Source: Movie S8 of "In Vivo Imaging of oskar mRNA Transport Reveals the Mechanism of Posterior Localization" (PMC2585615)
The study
The authors film oskar mRNA particles in living Drosophila oocytes, at about stage 9 of oogenesis, and test how cytoskeletal drugs and mutants affect their movement.

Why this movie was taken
A wild-type oocyte was treated with Latrunculin A, which depolymerises F-actin. Earlier work showed that such drugs make the oocyte cytoplasm stream early and align microtubules along the cortex, with plus ends thought to point along the flow. oskar mRNA carries MS2-binding sites and is labelled by MS2-GFP (small bright spots, shown in grey-green). Larger grey round structures in this wide-field imaging are yolk vesicles. Posterior is to the right. Left panel: single frames; right panel: temporal merge of successive frames, so moving spots can leave trails. The first part is an overview (scale bar 20 µm); the second is a close-up of cytoplasm (scale bar 2 µm). Thin coloured lines there appear to be traced tracks; their colour code is not given. 120 frames, 0.718 s apart; part of the file may be replayed.

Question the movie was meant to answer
Do oskar mRNA particles move without intact F-actin, and how do their speed and direction compare with the surrounding cytoplasm?

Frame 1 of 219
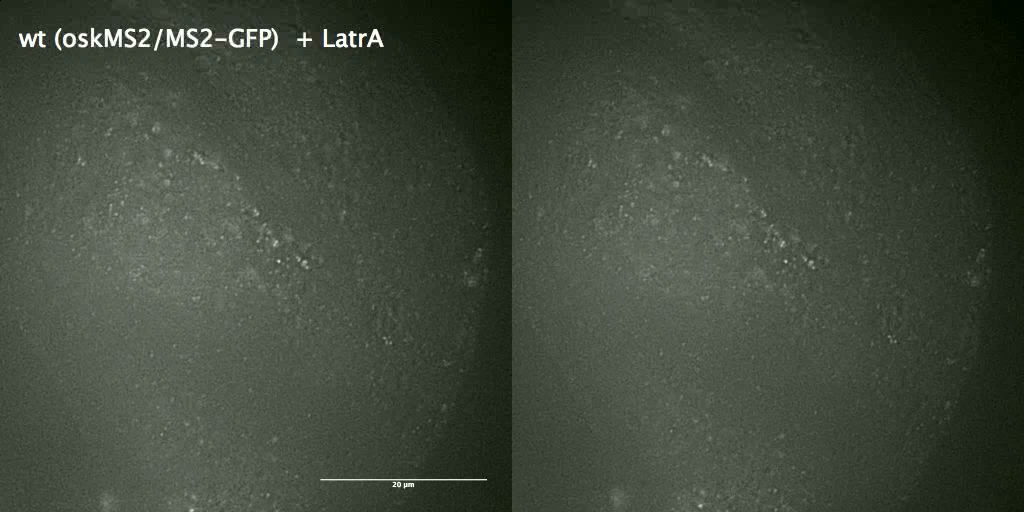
The Drosophila oocyte is supplied with oskar mRNA by its nurse cells and must concentrate it at the posterior pole, where Oskar protein founds the germ plasm and specifies the abdomen. Other work shows that oskar is packaged with proteins into particles that kinesin-1 carries toward microtubule plus ends, and that at stage 9 the microtubules are only weakly biased toward the posterior. Kinesin also stirs the cytoplasm by dragging cargo through it. An F-actin mesh normally restrains this stirring, and cortical actin, with myosin V, helps hold oskar once it arrives. Latrunculin A sequesters actin monomers, so filaments disassemble. The experiment thus asks whether particles still travel on microtubules without intact F-actin, or simply drift with the released flow, which the yolk vesicles should report.

At this moment, MS2-GFP marks fine oskar particles dispersed through the ooplasm, with brighter clusters in an oblique band across the interior and a small group beside the rounded posterior cortex. That group may be anchored mRNA, but I see no continuous posterior crescent, so much of the visible oskar is still in the cytoplasm. Some larger, paler bodies are probably yolk. One frame cannot reveal transport or streaming, and the temporal merge shows no clear trails yet.

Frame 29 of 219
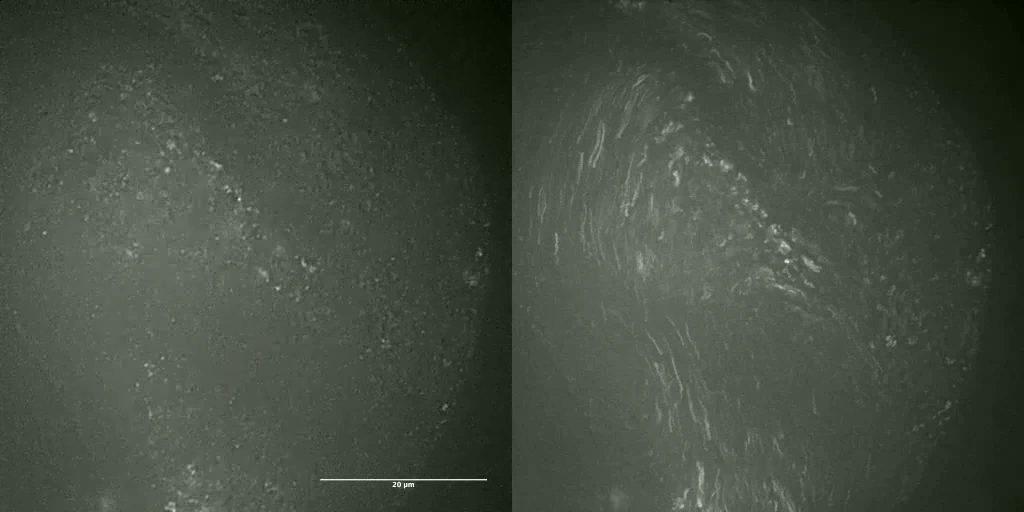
The ooplasm is already circulating, carrying oskar particles around one large eddy from the first seconds of the movie. MS2-GFP trails that built up over roughly 20 s run nearly parallel to their neighbours. They cross the anterior interior, curve over at one side of the oocyte, and turn back on the posterior side of the oblique band. The flow is fastest in the downstream part of the anterior stream, at about 0.23 to 0.3 µm/s, and about 0.2 µm/s farther upstream. The posterior limb returns in roughly the opposite direction at only about 0.1 µm/s.

Shared direction over tens of micrometres and a smooth turn suggest that most of this motion is bulk flow. It is probably powered by kinesin: in other work, Latrunculin A removes the actin mesh and starts premature streaming, and the mesh normally holds back kinesin-driven flows (PMC2034408). Individual motor-driven runs may be hidden within it.

The flow is uneven: clusters in the oblique interior band shift less, as expected near the eddy's centre, and the posterior group barely moves. That group may be anchored, or simply in still cytoplasm; its persistence alone does not show that cortical actin survives.

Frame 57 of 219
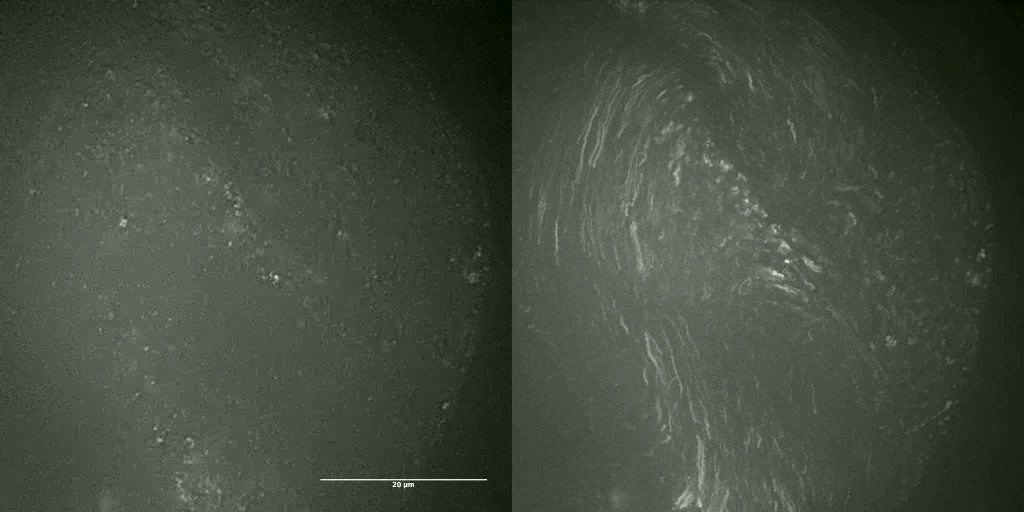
The oocyte keeps streaming steadily around the same eddy, and one oskar particle now clearly outruns the fluid carrying its neighbours. In the anterior stream, a bright clump of oskar particles (or possibly yolk) covers about 3.5 to 3.8 µm in 20 s, under 0.2 µm/s, with no obvious pauses or reversals. Distant bodies move with it at similar speed, as bulk flow predicts.

Farther upstream, between about frames 45 and 54, a small faint MS2-GFP particle travels 4.7 µm in 6.5 s, or 0.7 µm/s, while the ooplasm around it drifts at about 0.2 µm/s. It heads broadly with the flow but angles more toward the anterior. That is too fast for local drift, so a motor, probably kinesin, is likely pulling it along a microtubule.

The oblique interior band barely joins in. Its brightest cluster creeps only about 1.5 µm, mostly toward the posterior, which fits the slow centre of the eddy, with the return limb on its posterior side.

The posterior group still has not moved, and no crescent has built up there.

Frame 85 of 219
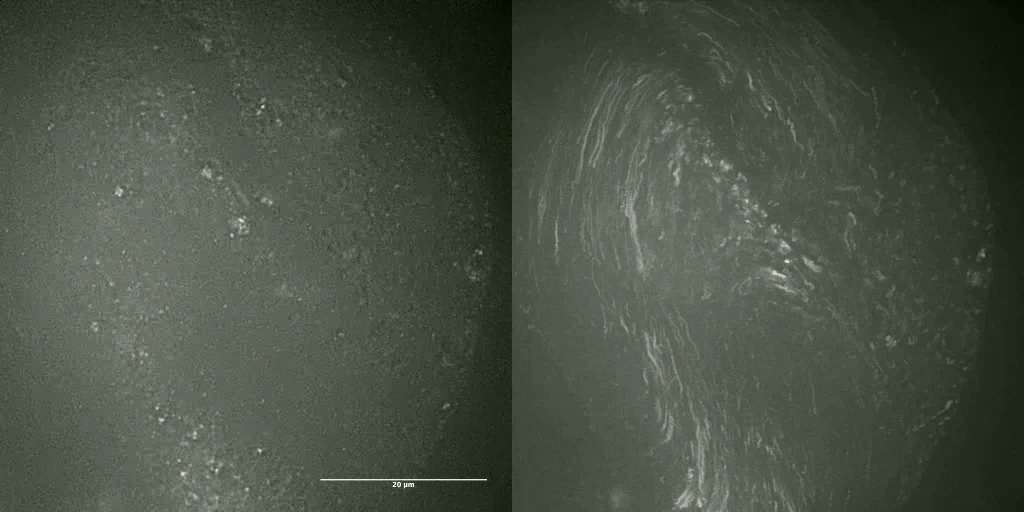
The streaming ooplasm still carries most oskar particles as a loosely coherent fluid, while a few small ones dart through it. Along the anterior stream, particles entering from one side advance about 2 µm in 20 s, those midway nearly 3 µm, and the bright clump ahead about 3.7 µm (roughly 0.1, 0.14 and 0.18 µm/s), all in nearly the same direction. Neighbours keep their spacing, as expected if fluid carries them.

Against this background, one particle near the stream's anterior edge covers 5.3 µm in 8 s (about 0.7 µm/s), nearly twice the flow there. Another upstream covers about 4 µm in 7 s (0.6 µm/s) in flow of 0.2 µm/s. A third, in slow ooplasm posterior to the stream, moves 1.9 µm in 3.6 s (0.5 µm/s) where its surroundings creep at about 0.1 µm/s or less. Flow cannot easily explain the last two, so motor-driven runs probably recur under Latrunculin. All three head broadly with the local flow, as expected if streaming aligns the microtubules they use.

One interior-band cluster stays almost in place, while the previously brightest drifts about 1.5 µm toward the return limb's heading. That cluster fades as others brighten, most likely because they cross the focal plane, so this need not mean mRNA loss or assembly.

The posterior group remains still and the oskar crescent has not formed: this stirring has not visibly enriched mRNA there over these 20 s.

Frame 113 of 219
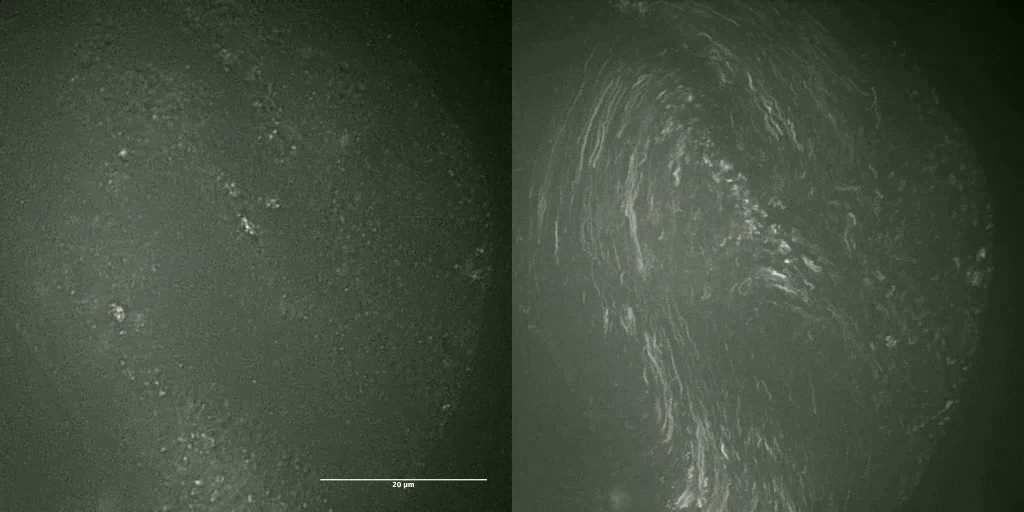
Oskar particles continue to circulate in opposite directions on either side of the interior band, and fast runs appear within this flow. In the anterior stream, one MS2-GFP cluster advances about 4.7 µm in 20 s (0.23 µm/s) at nearly constant pace. Another farther upstream moves the same way at about 0.2 µm/s. On the band's posterior side, a cluster covers about 3 µm in roughly the opposite direction. The band's brightest cluster shifts only about 1 µm, which fits the slow centre.

Two small particles move differently, each covering about 2 µm in 3.6 s, or nearly 0.6 µm/s. One lies in sluggish ooplasm posterior to the upstream end of the stream, where its surroundings move at roughly 0.1 µm/s. It follows nearly the same route that another fast particle took a few seconds earlier, as if both used one microtubule or bundle. The other crosses slow-moving ooplasm beside the stream at three or more times the local speed. Smooth opposed currents with a few faster particles fit two coexisting processes: bulk stirring and motor transport, both probably driven by kinesin.

The upstream cluster brightens while a neighbour fades out, most likely because the circulation also carries particles through the focal plane.

The posterior group stays in place but dims, perhaps from defocus, with no crescent forming.

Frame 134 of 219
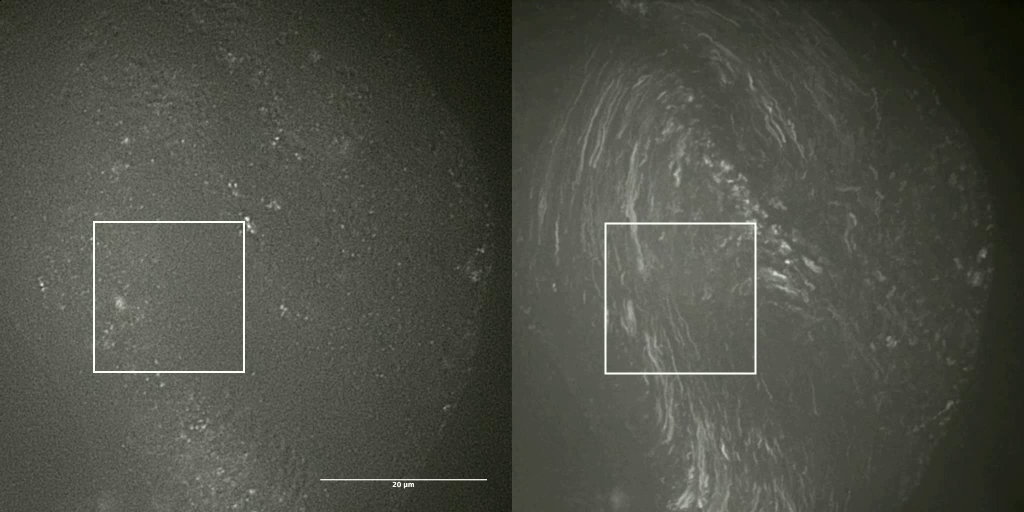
The ooplasm keeps streaming for about the first 5 s of this interval; after that the movie holds a single image while a region is boxed, so the sudden stillness is not an arrest of flow. Until the hold, the bright clump in the anterior stream advances just over 1 µm (about 0.2 µm/s), and a group farther upstream goes the same way at a similar or slightly higher speed. The interior band's brightest cluster barely shifts, so the shear between stream and eddy centre persists.

The clump blurs while particles beside and behind it sharpen, most likely because they cross the focal plane rather than because oskar complexes assemble or come apart.

The boxed region, about 18 µm wide, spans the stream and quieter ooplasm beside it. At higher magnification, fine particles could be compared with adjacent yolk: those outpacing or crossing the local flow would point to motor transport, while matching motion would favour drift. The posterior group remains in place, still without a crescent.

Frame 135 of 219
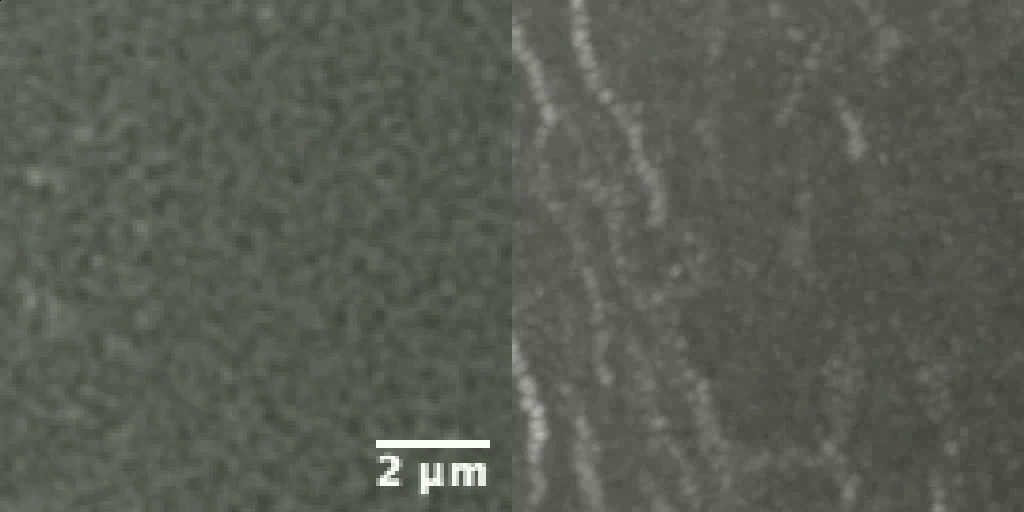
The same streaming ooplasm is now seen at the scale of single oskar particles; the cut to higher magnification is not a change in the oocyte. It also goes back in time: the particle pattern is that of the overview about 27 s after its start, near frame 38, so what follows revisits motion already seen.

In the temporal merge, MS2-GFP particles have left beaded trails, each bead probably one particle caught at successive time points. Most trails run side by side across the anterior-posterior axis, leaning slightly toward the anterior in the direction of flow, and are clearest on the anterior side. Ooplasm farther posterior holds fewer, fainter trails, consistent with the shear already seen between stream and eddy centre.

Near-parallel paths fit a shared current, but particles moving along aligned microtubules would look similar. One short, faint trail leans the other way, making it a possible independent run, though it could be chance alignment of spots.

The close-up covers about 9 µm of ooplasm in the upstream part of the stream. It overlaps the boxed region only in part and is about half its width, but its scale bar agrees with the overview's, so speeds measured here can be trusted.

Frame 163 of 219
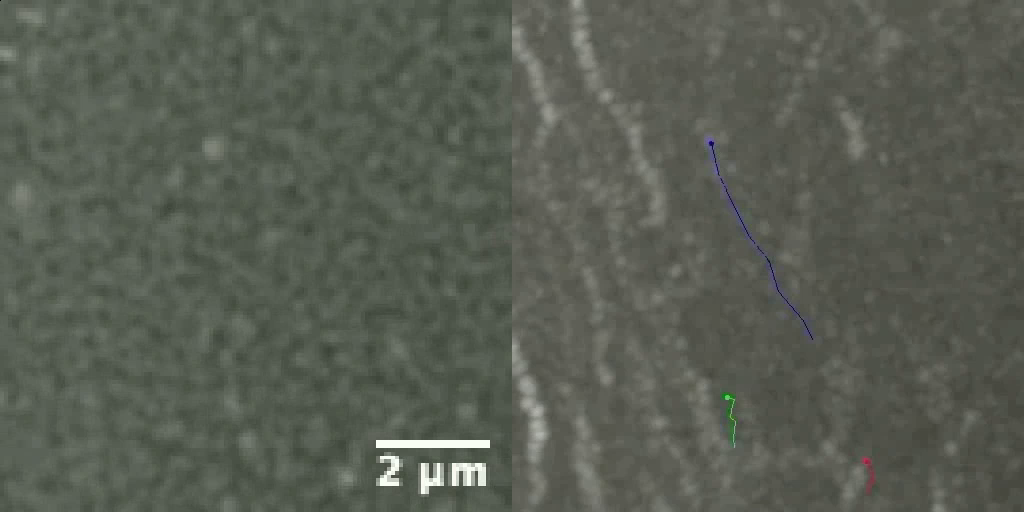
One oskar particle clearly outruns its surroundings, strong evidence for motor transport after Latrunculin. The MS2-GFP particle on the longest track covers about 4.7 µm in 6.5 s, or 0.7 µm/s, without a visible pause. Two tracked bodies 2 to 5 µm away creep over 1.1 µm in 5.7 s and 0.7 µm in 4.3 s, or 0.17 to 0.19 µm/s. Untracked material around them drifts at about 0.2 µm/s, so the slow tracks follow the flow and the fast particle moves about four times faster. This is the same particle that ran through the upstream stream in the overview.

All three head across the oocyte the same broad way, with the fast particle angling more toward the anterior. Probably kinesin pulls it along microtubules roughly aligned with the flow. A narrow faster current is possible, but would need steep shear. Whether the slow tracks follow yolk or mRNA is not stated.

The tracks then restart along identical paths, so this is a replay, not a second run.

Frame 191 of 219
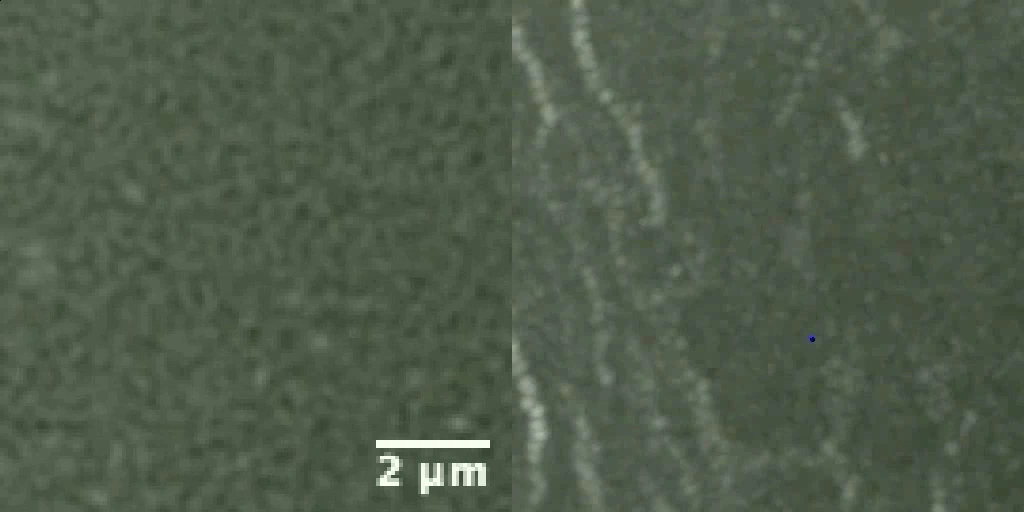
The ooplasm shows no new transport event here. The same streaming sequence is being replayed slowly, and the fast oskar particle's marker has returned to the exact start of its earlier long track, so this is the same run and not independent evidence.

Playback now holds every second image for several frames, so each new image stands for two acquisitions, about 1.4 s of real time. On that clock, a faint MS2-GFP spot away from the tracks, probably one particle, advances roughly 0.7 µm in about 2.9 s, or 0.25 µm/s, in the stream's direction. That is close to the speed of the surrounding ooplasm, so drift is enough to explain it. The beaded trails beside it stay fixed because the merge shows the path history; it does not mean particles have stalled.

The two slow tracks have not begun when the fast one does. Track lengths alone therefore cannot be compared; the inferred motor run rests on speeds measured over each track's own duration.

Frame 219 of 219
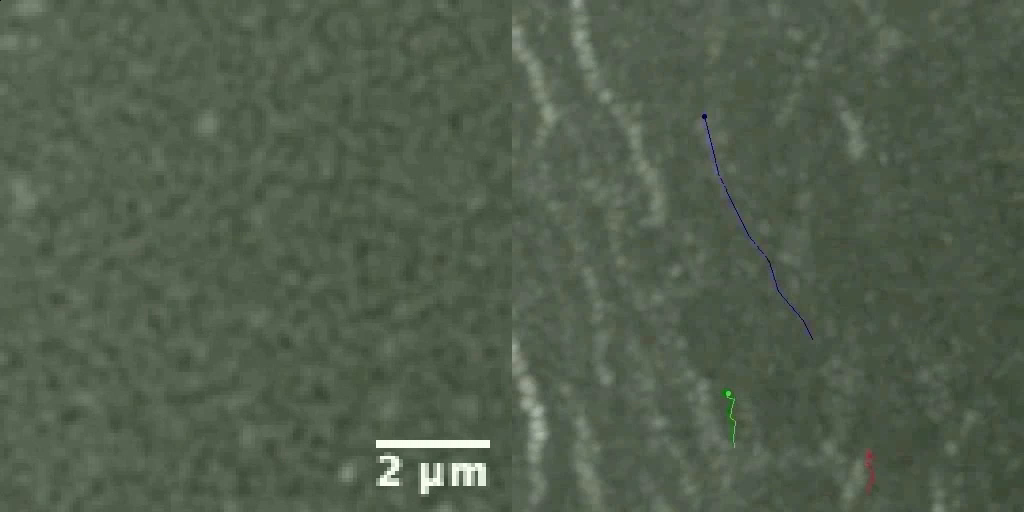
The ooplasm carries its contents slowly across the oocyte while one oskar particle travels much faster through it. This replay adds a useful check: a discrete MS2-GFP spot, among the brightest in the field, keeps pace with the long track at a nearly constant offset of about 0.3 µm from its marker, so the track follows a real particle. Over the same images, a broad, pale body nearer the anterior, possibly yolk, moves the same general way by only about 1.1 µm, against a net 4.3 µm for the particle. That ratio needs neither the frame rate nor the scale bar, and the slow tracks agree with it.

The particle's path starts oblique to the flow and bends closer to it, as if following a curved microtubule, probably by kinesin. All tracks halt together at times, which is playback holding, not motor pausing.

Oskar transport thus probably persists after Latrunculin, alongside bulk drift. Only this run is magnified and traced, but similar fast movements in the overview show that it is not unique. There is no actin label to confirm filament loss.

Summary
Nurse cells supply oskar mRNA to the oocyte, which must concentrate it posteriorly; other work shows that kinesin-1 carries it along weakly polarised microtubules. Kinesin also drives stirring of the ooplasm, normally restrained by an actin mesh (PMC2034408).

In this Latrunculin-treated oocyte, one large eddy turns from the first seconds to the end of the overview near 86 s. Its anterior stream runs at about 0.13 to 0.3 µm/s, and its posterior limb returns at about 0.1 to 0.15 µm/s around a slow interior band. A posterior group stays put and no crescent forms. In the study's untreated wild-type movie, by contrast, the ooplasm shows no coherent stream and oskar forms a bright posterior crescent.

A few small particles move faster, at 0.5 to 0.7 µm/s. The close-up magnifies one of them, from about 27 to 37 s of the overview: it travels 4.7 µm in 6.5 s, while two tracked neighbours creep at 0.17 to 0.19 µm/s. Later footage replays this run. Probably kinesin still moves oskar along microtubules while the released flow carries other particles.

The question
Largely answered. Oskar particles clearly move after Latrunculin. Most drift with the eddy, visible by frame 29. At frames 45 to 54, replayed in close-up by frame 163, one particle moves about four times faster than the surrounding ooplasm. Similar fast movements occur at frames 56 to 67, 69 to 79, 78 to 83, 86 to 91 and 92 to 97, two of them in ooplasm creeping at about 0.1 µm/s. The first of these only doubles a fast local flow and is weaker evidence. All those found head broadly with the local flow, up to about 45 degrees from it.

This supports motor transport in addition to drift. Speeds are reliable, since the close-up and overview scales agree. The runs are few and faint, so their frequency is not known, and runs against the flow could be missed. The slow tracks' identity is unstated, and actin loss is not shown.

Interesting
1. The posterior group, and a smaller spot beside the posterolateral cortex, hold position from frame 1 to 134 while the interior streams. Residual anchoring could resist the drug, or the flow may stagnate there: measured flow beside the posterior cortex is near zero. The immobility is clear, its cause unknown. Test with an actin reporter, yolk tracking beside the cortex, and photobleaching to measure mRNA exchange.

2. Bright oskar clusters persist along the eddy's slow interior band. Slow circulation might retain them, or they might mark a local structure. The band was already present at frame 1, when the eddy was already turning, so I am unsure that flow made it. Test by imaging before and during treatment, with flow mapping in several focal planes and colchicine to stop streaming.

3. Fast particles run broadly with the flow, and two pass along nearly the same route at frames 78 to 83 and 86 to 91. Streaming may have washed microtubules into line, which would in turn align motor runs and strengthen the flow, as proposed for oocytes lacking the mesh (PMC2034408). Shared tracks are likely but rest on few examples. Test by imaging oskar with labelled microtubules and EB1, and by comparing many runs with local flow in slow-kinesin mutants.

